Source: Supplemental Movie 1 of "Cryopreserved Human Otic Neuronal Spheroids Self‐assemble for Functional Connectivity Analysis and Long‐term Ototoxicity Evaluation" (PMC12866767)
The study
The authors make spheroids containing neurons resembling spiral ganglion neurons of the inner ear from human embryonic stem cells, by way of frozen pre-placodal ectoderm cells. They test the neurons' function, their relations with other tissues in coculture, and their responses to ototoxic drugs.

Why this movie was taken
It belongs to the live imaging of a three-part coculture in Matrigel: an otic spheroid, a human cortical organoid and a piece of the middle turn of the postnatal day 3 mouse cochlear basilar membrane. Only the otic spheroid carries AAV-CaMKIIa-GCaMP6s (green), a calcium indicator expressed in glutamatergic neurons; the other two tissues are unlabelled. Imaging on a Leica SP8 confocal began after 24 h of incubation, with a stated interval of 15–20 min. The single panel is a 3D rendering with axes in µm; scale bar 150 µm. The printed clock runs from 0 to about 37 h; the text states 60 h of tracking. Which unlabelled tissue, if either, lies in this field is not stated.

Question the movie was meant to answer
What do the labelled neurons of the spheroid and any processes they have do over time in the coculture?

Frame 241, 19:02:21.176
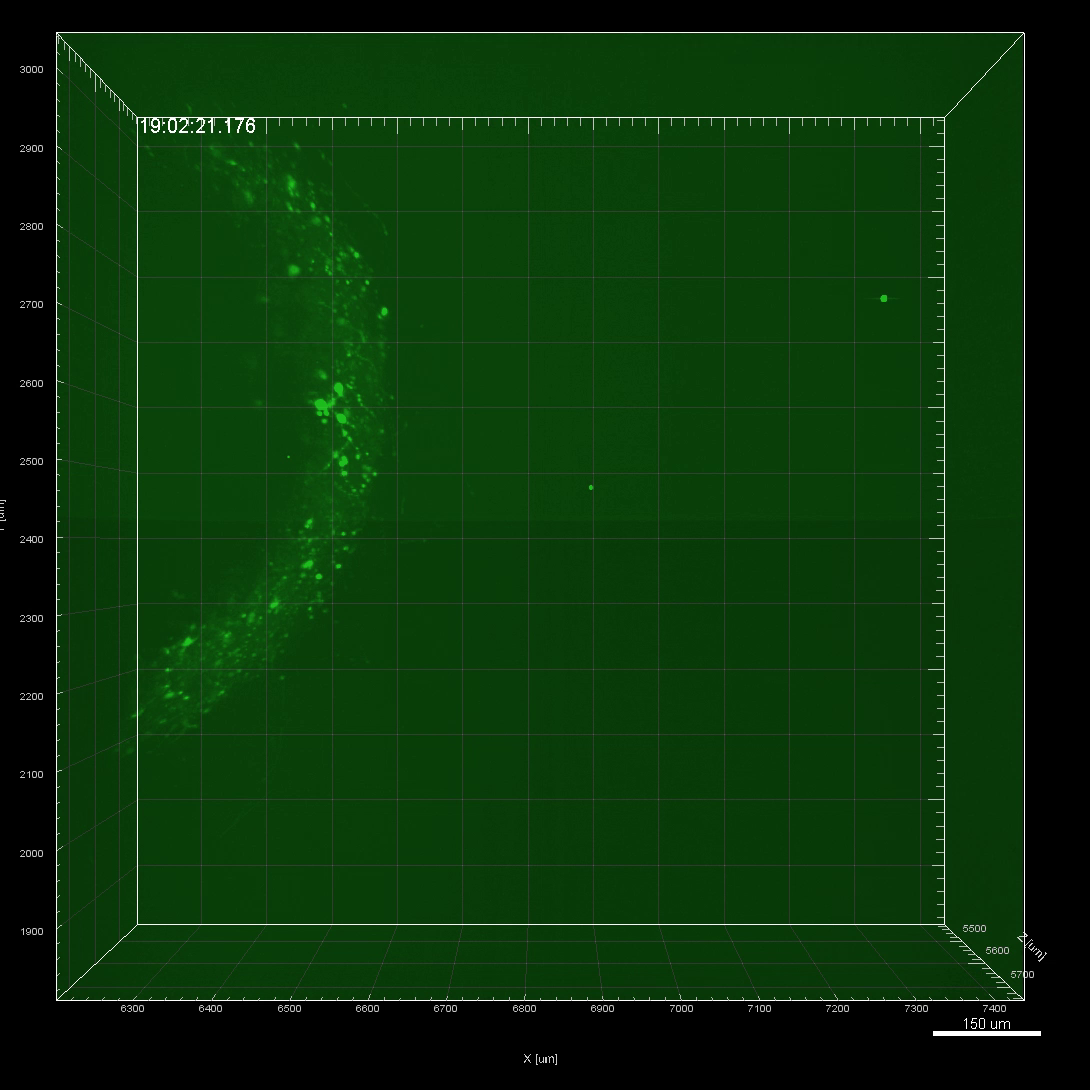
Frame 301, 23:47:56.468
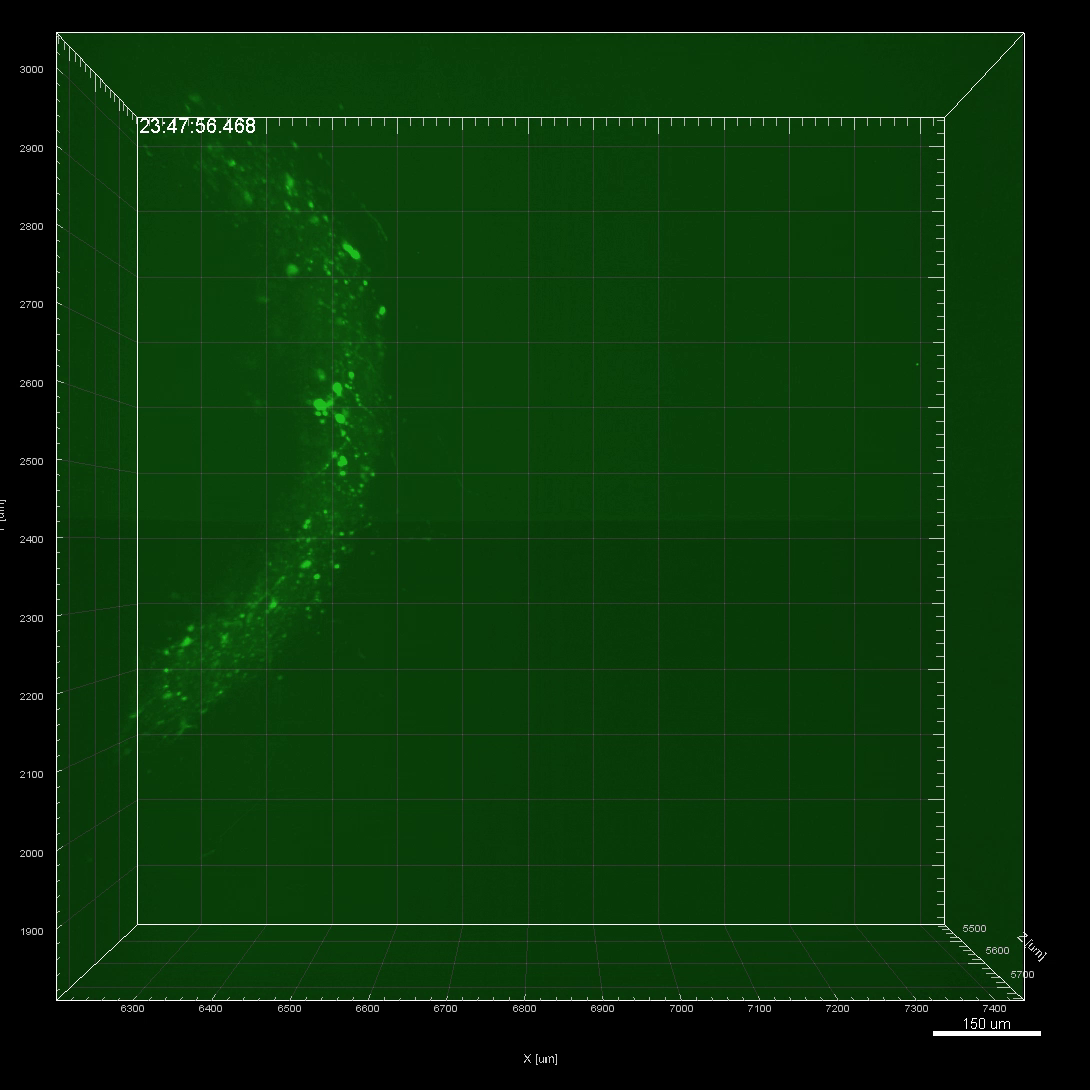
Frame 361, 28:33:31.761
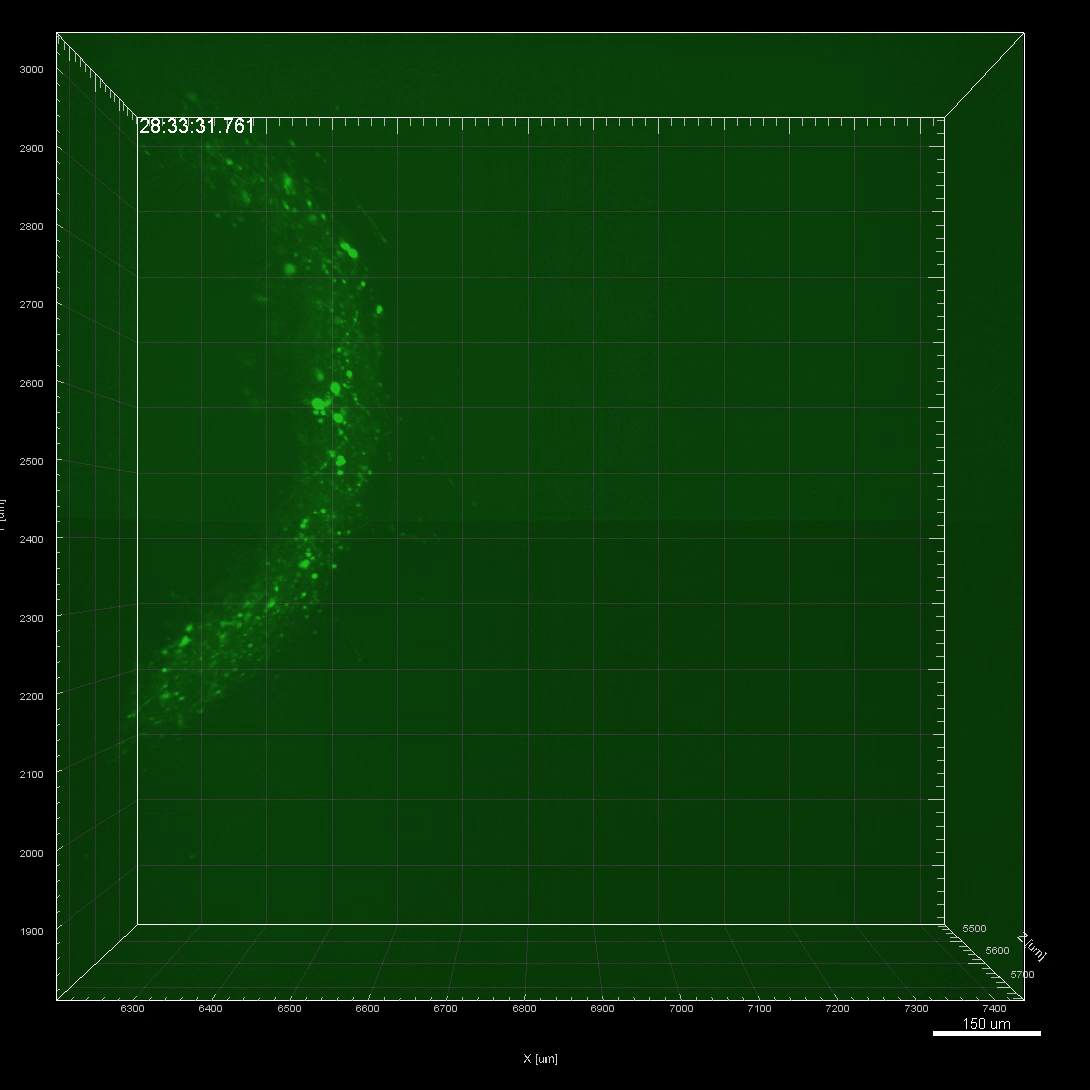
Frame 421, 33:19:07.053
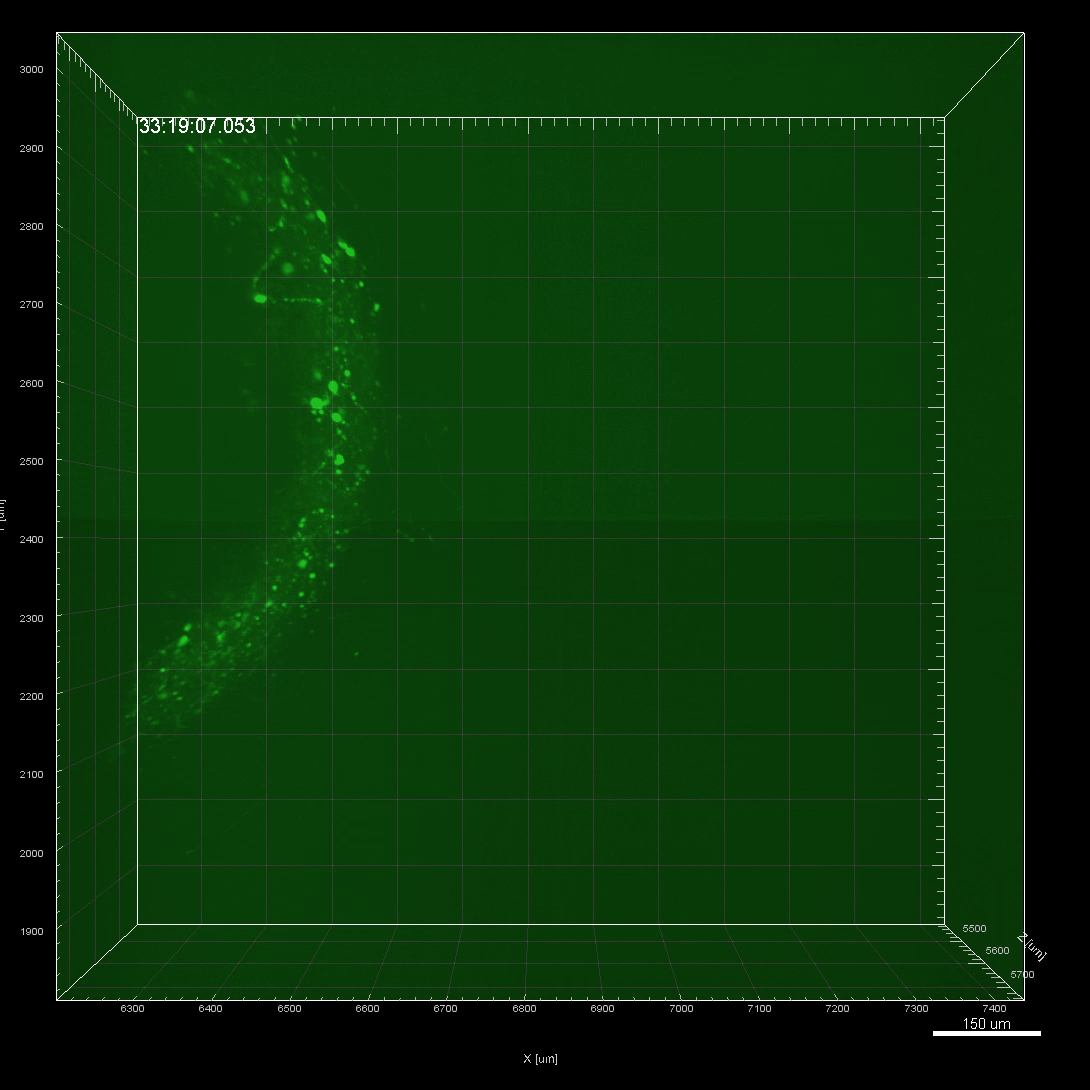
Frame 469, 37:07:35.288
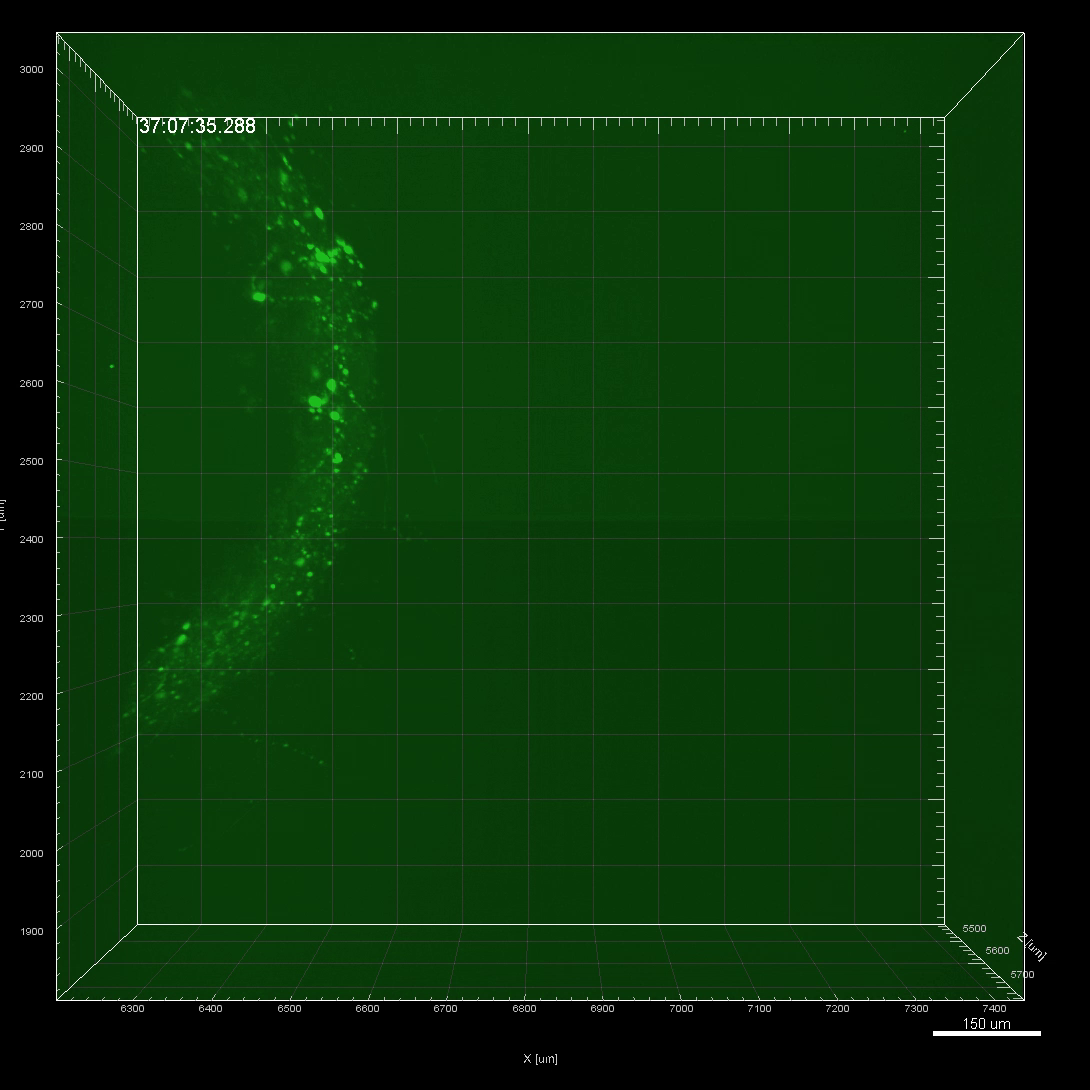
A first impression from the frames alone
Late sustained brightening events cluster in one region and may follow a connected path. Seen: the straight upper neurite shortens between about 30 and 32 h. Two neurons near the upper margin brighten at about 31:45, the interior neuron at 33:00-33:19, and a 70 µm upper-margin cluster at 34:16-34:31. The first bright group and the lower band hardly change meanwhile. One process of the interior neuron curves up toward the area that ignites about an hour later, and the other runs to the margin band. Inference: sustained high calcium may pass between neighbouring or connected neurons over tens of minutes to hours, far slower than a calcium wave. The route could be injury signalling, released glutamate or ATP, or gap junctions. The 9:17-9:31 event beside the already bright first group fits the same pattern. A shared local stress, such as poor oxygen supply or tissue strain, would look similar, and one late cluster could be chance.

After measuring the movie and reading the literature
Single neurons switch on and stay bright
In a coculture given no drug, single human ear-type neurons switch to a very bright calcium signal within one or two scans and stay bright for hours, some in the second movie then break into beads as degenerating neurons do, and nothing measured shows that the bright state passes from one neuron to the next.

The tests that would name the cause, a death dye, blockers, less light and depth data, cannot be run on these files. The test of degeneration that could be run failed in this movie: 0 of 4 elongated events broke up.

What is seen is firm. Near the upper margin one focus steps up at frame 399 and three more at frame 402. The interior neuron follows at 417-421, and a cluster at 432-435. Each step takes one or two volumes of 14-19 minutes. Followed as the tissue moves, the three late events stay bright to the end, and so do the five earlier large ones, one of them nearly back to its earlier level. The first bright group and lower band stay flat. All 5 late event groups lie in the upper zone, against 3 of 9 earlier (p=0.028, zone chosen afterwards). The reader's "two neurons" are about four foci, and the neurite's withdrawal was seen but not measured.

A neuron that cannot clear calcium stays bright, and its neurites may then swell and break into beads. Movie 2 shows that sequence: one neuron's longest piece falls from 133 to 23 pixels in three hours. By the same measure 5 of 12 elongated Movie 2 components fragment, perhaps 4 separate cells, against 12 of 188 samples of standing bright pieces (p=0.0013, or 0.007 with the pair merged). The other 7 do not. So degeneration is likely for a minority of Movie 2 events, about 75% for those that bead, and only an inference by resemblance for the late events here, about 55%. Lasting high calcium in living cells remains a serious rival.

Passage from neuron to neuron is not supported. The interior neuron's process stops about 25 µm short of the cluster in projection (eye estimate), and onsets go margin, interior, margin. Shuffled onset times give p=0.003-0.004 at 100 µm with loose detection, 0.11-0.21 with standard detection, and 0.005-0.008 at 150 µm with standard detection; strict detection finds nothing. Movie 2 gives 0.07-0.75, with one earlier 0.04. The test found only 18-53% of injected chains, so spread is not excluded. Shared stress, parts of one cell, or chance fit as well.

The paper shows only outgrowth, in Fig. 6b, and does not mention these events. PMC9699699 already links ultralong GCaMP signals to possible neuronal death and broken neurites. What remains is a caution for one spheroid seen in two movies, if they are of the same spheroid.

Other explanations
The shares overlap, since the first four concern the late grouping and the rest concern the brightening itself.
1) Serial spread by glutamate, ATP, gap junctions or contact. For: 5 of 5 late groups in one zone within about 4 h. Against: visible gap in projection; order is margin, interior, margin, with no one direction; clustering depends on detection level and fails to repeat robustly in Movie 2. About 15%. Route untested.
2) Shared local stress (oxygen, strain, light dose, GCaMP/AAV load). For: three foci step in the same volume (frame 402); persistent onsets in both movies. Against: nothing was varied. About 45%.
3) Parts of one or two cells seen as several foci. For: same-volume onset. Against: up to ~130 um apart, no joining process seen. About 30%.
4) Chance grouping of independent events. One spheroid, 5 late groups, zone picked afterwards. About 30%.
5) Living neurons with lasting high calcium, not degenerating. For: 0 of 4 elongated main events fragment; many keep shape and brightness for hours. Against: beading in 5 of 12 Movie 2 components. About 35% for main late events.
6) A fast calcium wave or ordinary activity. Against: steps last hours; the paper's own transients and GDP-like events last seconds to minutes. <5%.
7) Rising AAV expression. Against: onset in one or two volumes. <5%.
8) Focus change or tissue rising into view. Against: late patches move 0-3 px, neighbouring regions flat, whole processes appear in place. About 7%; raw stacks needed.

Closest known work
NEAREST, PMC9699699 (opened, passages read): cultured mouse cortical neurons with viral GCaMP6m show ultralong calcium signals that 'may be associated with apoptotic death', and later broken neurites. Same: persistent GCaMP signal, broken neurites. Differs: mouse cultures over weeks.
PMC11232372 (opened, passages): 'GCaMP-filled' calcium-loaded neurons in neonatal slices, unresponsive, increasing with incubation alongside propidium iodide-positive cells. Differs: cut tissue, has a death dye.
PMC8973397 (opened, passages): axonal calcium rise just before fragmentation after cutting DRG axons. Differs: imposed injury.
PMC5030638 (opened, passages) and PMC6072786 (opened, passages): toxicity passing between connected neurons through GluN2B receptors, with delayed calcium deregulation or dendrite blebbing. These test the spread idea with imposed insults and blockers; this movie does neither.
PMC6399429 (not opened, abstract opening): calcium-dependent fragmentation after NGF withdrawal.
LEFT AS NEW: only the setting and timing, i.e. human otic spheroids given no drug, onset in one or two volumes and, in a minority of Movie 2 components, beading within 3 h.

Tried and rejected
Fragmentation as a property of all events: 0 of 4 elongated main events, 5 of 12 elongated Movie 2 components. A wider-window version gave 3 of 16 events falling by 30% or more, all in Movie 2; its windows mixed in neighbouring onsets.
Fixed-position persistence: only 3 of 8 main and 7 of 22 Movie 2 components keep half the step at the end. In the main movie this is mostly tissue movement, as followed patches stay bright; Movie 2 was not re-followed, and two of its 22 components fall below half by 3 h.
Rigid drift of <0.3 px: withdrawn as a control, pinned by grid lines; Movie 2 moves ~99 px and was corrected approximately.
Clock digits detected as events: removed.
Directional path: order margin, interior, margin.
Space-time clustering: three detection levels, two merging distances, with and without the last 7 h, plus an injection test showing low power.
Brightness ranking: not possible, bright somata saturate near 188.

